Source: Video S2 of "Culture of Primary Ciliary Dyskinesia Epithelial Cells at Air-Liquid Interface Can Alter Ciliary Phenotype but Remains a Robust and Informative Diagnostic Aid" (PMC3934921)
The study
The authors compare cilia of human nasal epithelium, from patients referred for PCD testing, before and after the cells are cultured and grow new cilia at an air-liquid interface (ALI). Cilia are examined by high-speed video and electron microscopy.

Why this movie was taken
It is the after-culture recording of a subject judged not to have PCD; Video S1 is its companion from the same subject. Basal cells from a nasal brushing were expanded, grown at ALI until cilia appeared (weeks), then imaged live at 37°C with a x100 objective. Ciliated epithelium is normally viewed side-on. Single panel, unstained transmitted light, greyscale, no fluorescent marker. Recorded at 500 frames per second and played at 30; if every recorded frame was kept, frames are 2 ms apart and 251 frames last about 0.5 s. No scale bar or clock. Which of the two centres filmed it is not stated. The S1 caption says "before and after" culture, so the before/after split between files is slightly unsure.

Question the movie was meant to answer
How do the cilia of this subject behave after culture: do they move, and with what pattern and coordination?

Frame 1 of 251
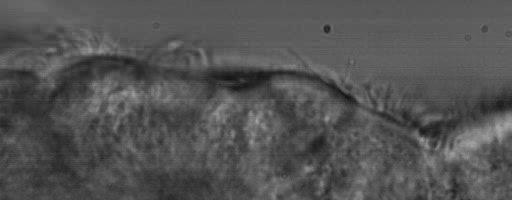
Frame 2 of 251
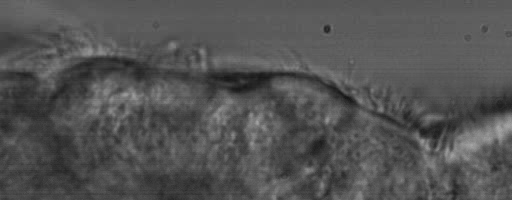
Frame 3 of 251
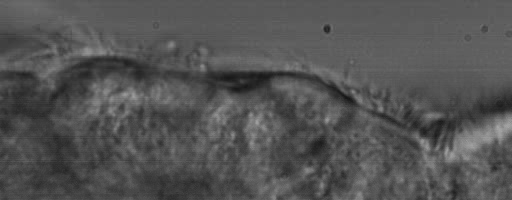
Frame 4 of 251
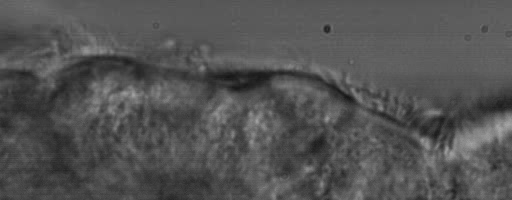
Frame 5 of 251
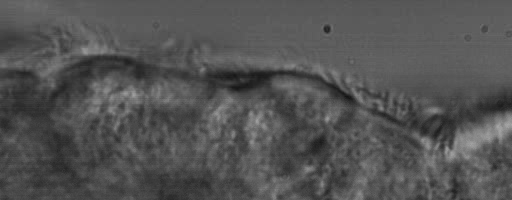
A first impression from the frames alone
Two beat rhythms coexist in one regrown epithelium, and the dome tuft slips past its neighbours. Seen: the earlier notes time the dome tuft at about 40 frames per beat and the cleft at about 31. At 2 ms per frame that is about 12.5 against 16 Hz, so the dome falls more than one beat behind the cleft within the recording. All cells share the same medium, temperature and genotype, so the difference must be local. Known: fluid coupling can entrain cilia only if their intrinsic rates are close enough and their separation small enough. Inference: the dome lies beyond the entrainment range, or its cilia differ in length, maturity, load or ATP supply. Its shafts look long and splayed, and longer cilia would bear more drag. For diagnosis, one frequency value per field would hide this spread.

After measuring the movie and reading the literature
Neighbouring cilia tufts keep different beat rhythms
In one half-second film of a cultured human nose lining, cilia on one domed cell beat about 12.6 times a second while tufts from the next patch onward beat 15 to 16 times a second, so the dome steadily falls behind; such patchworks of beat rates are already known in other ciliated tissues and in airway samples.

Do all cilia of one regrown nasal epithelium keep the same time? In this single half-second field they do not; why they do not is untested.

After removing tissue shake, cilia on the domed cell repeat their posture every 39-40 frames, about 12.6 beats per second if frames are 2 ms apart. Cilia from the next tuft to the cleft repeat every 31-33 frames, 15.0-16.3 per second. The count is complete: 39 of 39 dome tiles have the slow period, 67 of 67 measurable tiles in the other regions the fast one. A rigid periodic fit agrees. The change falls as a step at the dome's right flank. The first reader's 40 and 31 frames were right.

The dome therefore slips, by 1.2-1.4 cycles against a tuft of the next patch and about 1.8 against the cleft. Against the immediately adjacent tuft the two methods gave 0.79 and 1.10, and the slip is not perfectly even. The unfiltered phase tracker also followed whatever period it was started with, so it cannot count as separate proof of the rates.

Artefacts were tested. The cell bodies shake at several rates, one of them 13.5 Hz, near the dome's. After registration they show no 40-frame return, and single dome shafts sweep at that period in the kymograph. The dome's right half does carry some 15-16 Hz power, but no dome tile is led by it.

Among companions, fresh PCD cilia (S3) also hold two rates, 99 of 127 tiles at 21-23 frames and 24 of 24 in a tuft at 25-26; S4, with static cilia, shows none in 260; S1 cannot be judged because specimen and background move. Patchiness is thus not confined to this culture, on the strength of one other movie.

The likeliest reading is that cells differ in their own rate by more than local coupling can correct. With one or two slip cycles, weak coupling (up to about 1 Hz in our synthetic test) and rare locking cannot be excluded. Longer dome cilia found no support but were measured poorly. Depth could hide a larger separation.

The source paper reports mean rates per subject and does not describe spread within a field. The behaviour is known: frequency patches in zebrafish nose and brain, one rate per cell in human bronchial culture, several rates in one nasal sample, and linear drift between Volvox cells. What remains is a clean side-on example, real but ordinary.

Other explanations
1. Vibration or compression artefact near 13.5 Hz. For: cell bodies show it. Against: after registration the cell bodies' best lag is 29 (r 0.3) with no 39-41 return; dome keeps r 0.32-0.46 and a second return at 79; individual dome shafts sweep at that period in the kymograph. 3%.
2. Dome signal is a mixture of tufts at different depths (the first reader's refuter). For: dome is busy, autocorrelation moderate, 15-16 Hz share not negligible on its right half. Against: 0 of 39 dome tiles return at 29-35. Overlap of cilia that all beat near 12.6 Hz remains possible. 4%.
3. One rhythm with beat-to-beat jitter. Against: dome cycles 37.9-43.1 frames, other tufts 29.7-34.8 except one first cycle of 37.6 at the filter edge. 1%.
4. Dome and next tuft lie at different depths, so are further apart than they look. Untestable in one focal plane; would make the lack of locking unremarkable. 35% as contributor.
5. Dome cilia longer, less mature, loaded or short of ATP. Untested.

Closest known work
Nearest: PMC9940908 (opened), zebrafish nose and adult brain: beat frequency organised in stable patches, a cell's rate matches its patch, synchrony only local. Same phenomenon; differs in species and in viewing.
PMC5799192 (opened): human bronchial ALI cultures; cilia on one cell beat at the same frequency; frequency map in its supplement (not seen). Same kind of culture; no slip in the passages read.
PMC4518898 (opened): nasal brushings; frequency per region and synchronisation between parts, 'variety of frequencies we can observe on a single sample'.
PMC7545929 (opened): side-on nasal edges divided into 5 areas; cilia 'beat at different frequencies within each sample'.
PMC4113993 (opened): Volvox cells of different rate drift about linearly when far apart, slip at middle spacing, lock when close.
PMC10394421, PMC3607980 (opened): tools that map or histogram frequency within a field.
Left as new: only a side-on human nasal ALI example with the step located at one boundary and slip followed for 1-2 cycles. No claim that this is unreported elsewhere; the search covered abstracts only.

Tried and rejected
First FFT ran out of memory. Raw per-pixel peak map contaminated by 6.5/13.5 Hz shake and harmonics. Automatic edge detection for cilium length unreliable. Unfiltered template phase tracking depends on its starting period: dome started at 33 frames stayed at 15.0-15.8 Hz, tufts started at 39.5 stayed at 11.9-13.2 Hz; rates therefore rest on autocorrelation and the rigid-period fit, not on this. S1 as a repeat: withdrawn, since its background shares the right-side lag. Finer subdivision of 15.0-16.3 Hz not claimed. Synthetic control: cleft texture replayed at about 12.6 Hz recovered as 12.66 Hz.

